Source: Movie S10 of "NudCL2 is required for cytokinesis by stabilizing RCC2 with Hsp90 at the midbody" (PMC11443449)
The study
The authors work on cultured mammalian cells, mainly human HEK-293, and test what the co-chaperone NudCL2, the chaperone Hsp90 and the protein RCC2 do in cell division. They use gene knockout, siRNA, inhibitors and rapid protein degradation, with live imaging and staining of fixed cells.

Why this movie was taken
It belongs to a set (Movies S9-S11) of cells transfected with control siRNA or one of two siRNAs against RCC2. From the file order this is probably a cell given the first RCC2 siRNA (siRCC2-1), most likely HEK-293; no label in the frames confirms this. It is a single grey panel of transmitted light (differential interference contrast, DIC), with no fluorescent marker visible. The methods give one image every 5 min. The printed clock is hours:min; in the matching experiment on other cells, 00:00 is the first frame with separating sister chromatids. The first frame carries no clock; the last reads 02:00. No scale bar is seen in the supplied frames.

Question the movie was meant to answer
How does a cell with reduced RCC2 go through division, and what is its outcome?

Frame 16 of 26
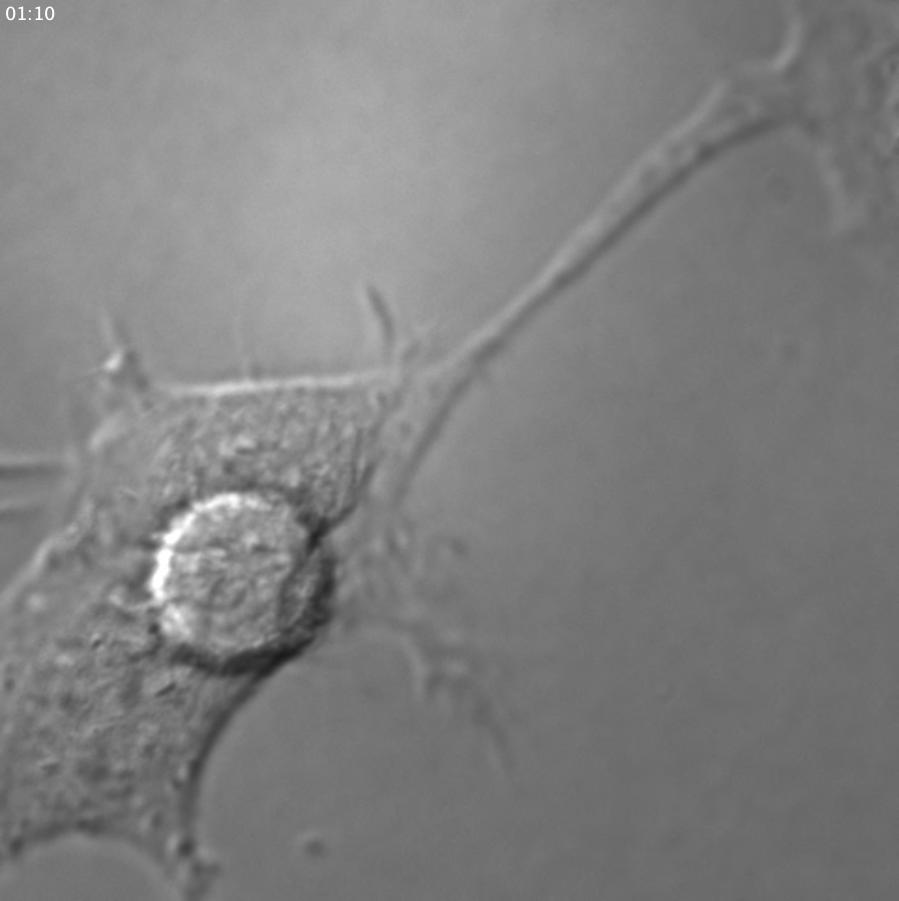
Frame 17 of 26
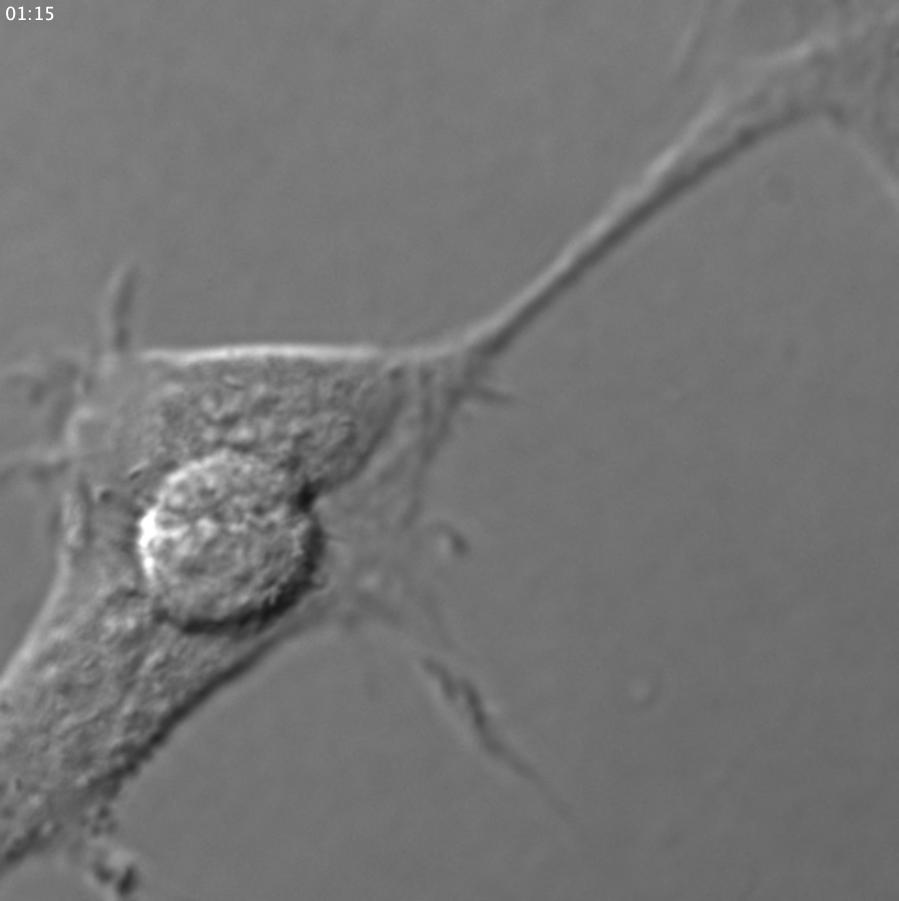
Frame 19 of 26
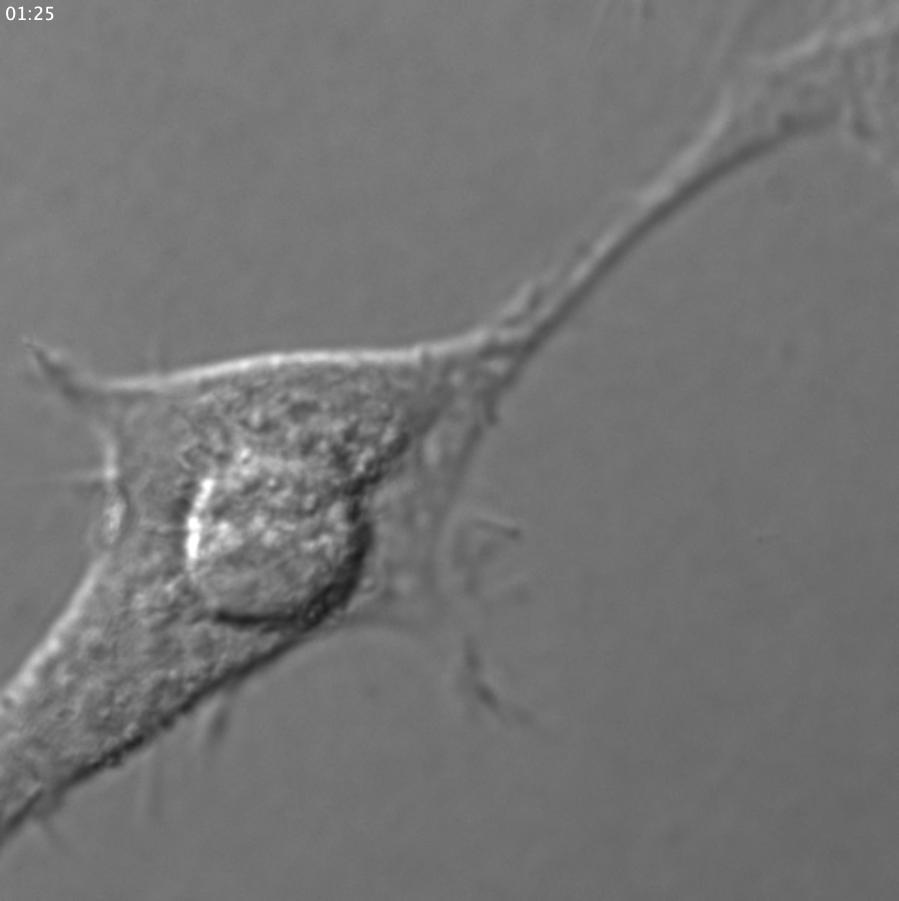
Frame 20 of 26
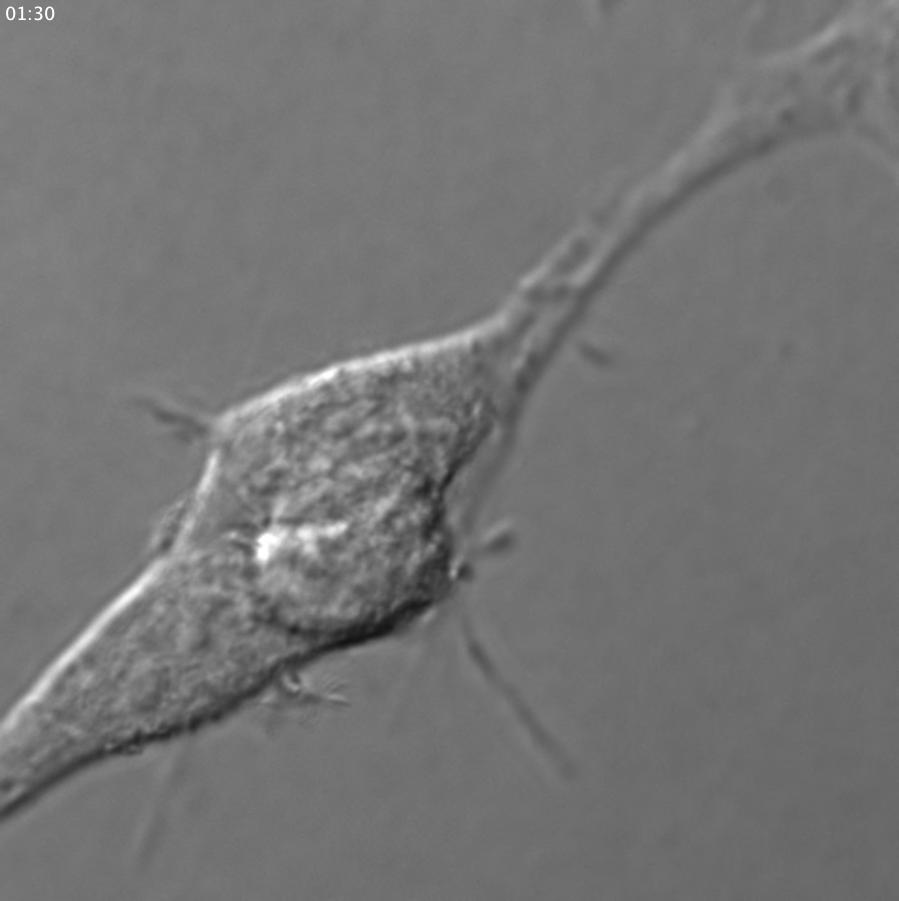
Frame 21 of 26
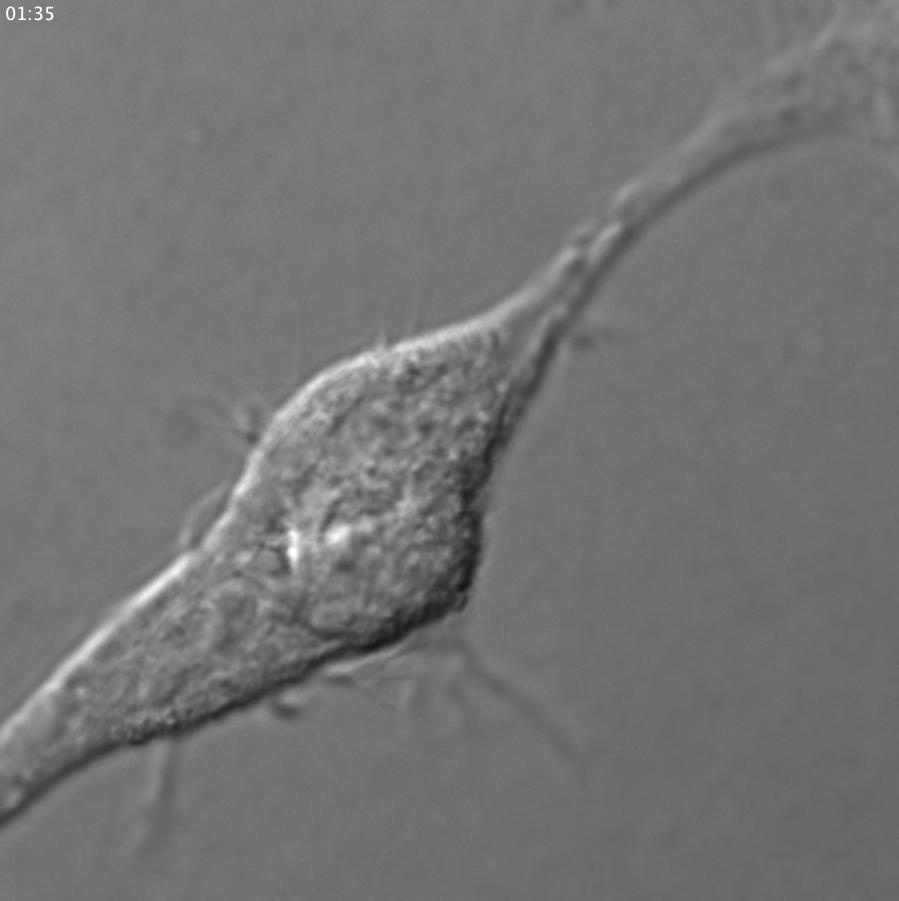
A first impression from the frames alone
Sister boundary lost more than an hour after apparently complete ingression. Seen: a deep cleft remains until 01:20, becomes a granular shoulder at 01:25, a gentle dip at 01:30 and a straight flank at 01:35, and does not return by 02:00. Fading starts before the strong inward contraction. Known: furrows can regress late if the bridge is unstable before abscission, giving a binucleate cell. Inference: late regression fits, and the interval suggests a fault in bridge maintenance and not in ring closure. Tight overlap or lower-daughter spreading is not excluded, because borders with other cells are also lost.

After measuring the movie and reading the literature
Two daughter cells lose their dividing cleft late
In one cell, matched to the paper's RCC2-knockdown figure, two daughters that looked pinched apart by 15 minutes after anaphase lost the visible cleft between them at about 80 to 95 minutes; the paper already reads this cell as a failed division, but the images cannot show whether the two daughters truly became one.

No test available in this movie can show that the two daughters share one cytoplasm. There is no membrane, DNA or midbody marker, and my line filter for a remaining membrane was unable to decide. So the observation stands, and the cause is open.

What is seen, in one cell: it cleaves into two round lobes by 00:10-00:15. The lower one lies across a neighbouring cell. At 01:10-01:20 a deep cleft is plain on the free right flank. Its traced depth is 42, 52, 38, 30, 38 and 17 px from 01:10 to 01:35, for a lobe about 162 px wide, and it is not seen again by 02:00. The trace also reads 15-19 px at 01:00-01:05, with two lobes obvious, so a small value is not proof of merging. That fading comes before contraction is weakly supported.

Other movies: daughters in 2 of 2 controls (S9, S1) keep a thin bridge and move apart. In 3 of 3 other knockdown or knockout movies the cleft becomes shallow late, but in all three it came back at least once: S11 at 01:35, S2 at 01:50-02:00, S3 at 01:45-01:50. In S11 and S3 a line between the sisters outlasts the cleft. S10 is thus the only one of these where the loss lasted and no full line is seen, over 25 min of follow-up. These are single movies chosen by the authors.

Late regression is still the likeliest reading for this cell, about 55%, because the paper's counts and fixed cells support failed division after RCC2 loss. Pressed, flattening sisters that remain two cells come close, about 40%: the upper daughter also blends with a non-sister neighbour. A bridge fault as opposed to a ring-closure fault is untested here; the disordered midbody markers in Fig. 6E-I are separate evidence from other cells.

The paper already makes the claim and cites this movie; Fig. 6B shows this cell but jumps from 00:50 to 02:00. Its Hoechst stills after rapid RCC2 loss (Fig. 6L) end in one rounded outline, though I could not count nuclei safely. The supplement legends from Fig. S2 on add no RCC2 live imaging. The nearest outside result opened is iASPP loss in HeLa cells, with regression after a delay of up to 10 h.

Left over: the timing in one cell, and a caution that DIC outlines alone may count pressed sisters as regressed. Photoactivated GFP in one sister plus a membrane marker would settle it.

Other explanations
(1) Sisters still two cells, joined by a bridge or already cut, pressed together and flattening: about 40%. For: cleft returned in 3 of 3 other movies and a sister line persisted in S11 and S3; in S10 the lower lobe lies over a neighbour's edge, and the upper daughter also loses its visible corner with that non-sister cell; a bright crease stays near the sister boundary to frame 23. Against: no complete line is seen in S10 after frame 21, but the same images might not show one. (2) Focus or choice of plane alone: about 3%. Methods say z-series, but the contour itself changes shape over several frames. (3) Furrow never closed and relaxed: about 2%, not testable at 5 min in DIC.

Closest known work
Nearest: PMC11443449 (source, opened): same cell and same claim; what is left is only the time of cleft loss in one cell and the caution that outline loss is reversible in the paper's own other movies. PMC5943338 (opened): iASPP-depleted HeLa, about 50% delayed failed cytokinesis, division lengthened by up to 10 h before furrow regression to a binucleate cell; same kind, other gene, longer delay. PMC4510650 (passages opened): RCC2/TD-60 depletion gives early mitotic delay, fewer cells in telophase and cytokinesis; no late regression in those passages. PMC4830538 (passages opened): NudC knockdown gives bridged and multinucleate cells; relative of NudCL2, not RCC2.

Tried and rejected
Texture mask for the notch: caught filopodia and gave false notches, dropped. Dark-rim trace: usable at frames 16-21 only. Circle-fit edge strength: poor fits after frame 20, and low at frames 9-10 too. Line filter: S10 values 11-25, S11 with a visible line 14.5-21, negative patches 7-41 (largest touches the cell edge), so no verdict on a membrane. My first count, '3 of 5 repeat the loss', was too broad: on closer viewing the cleft returns in all 3.

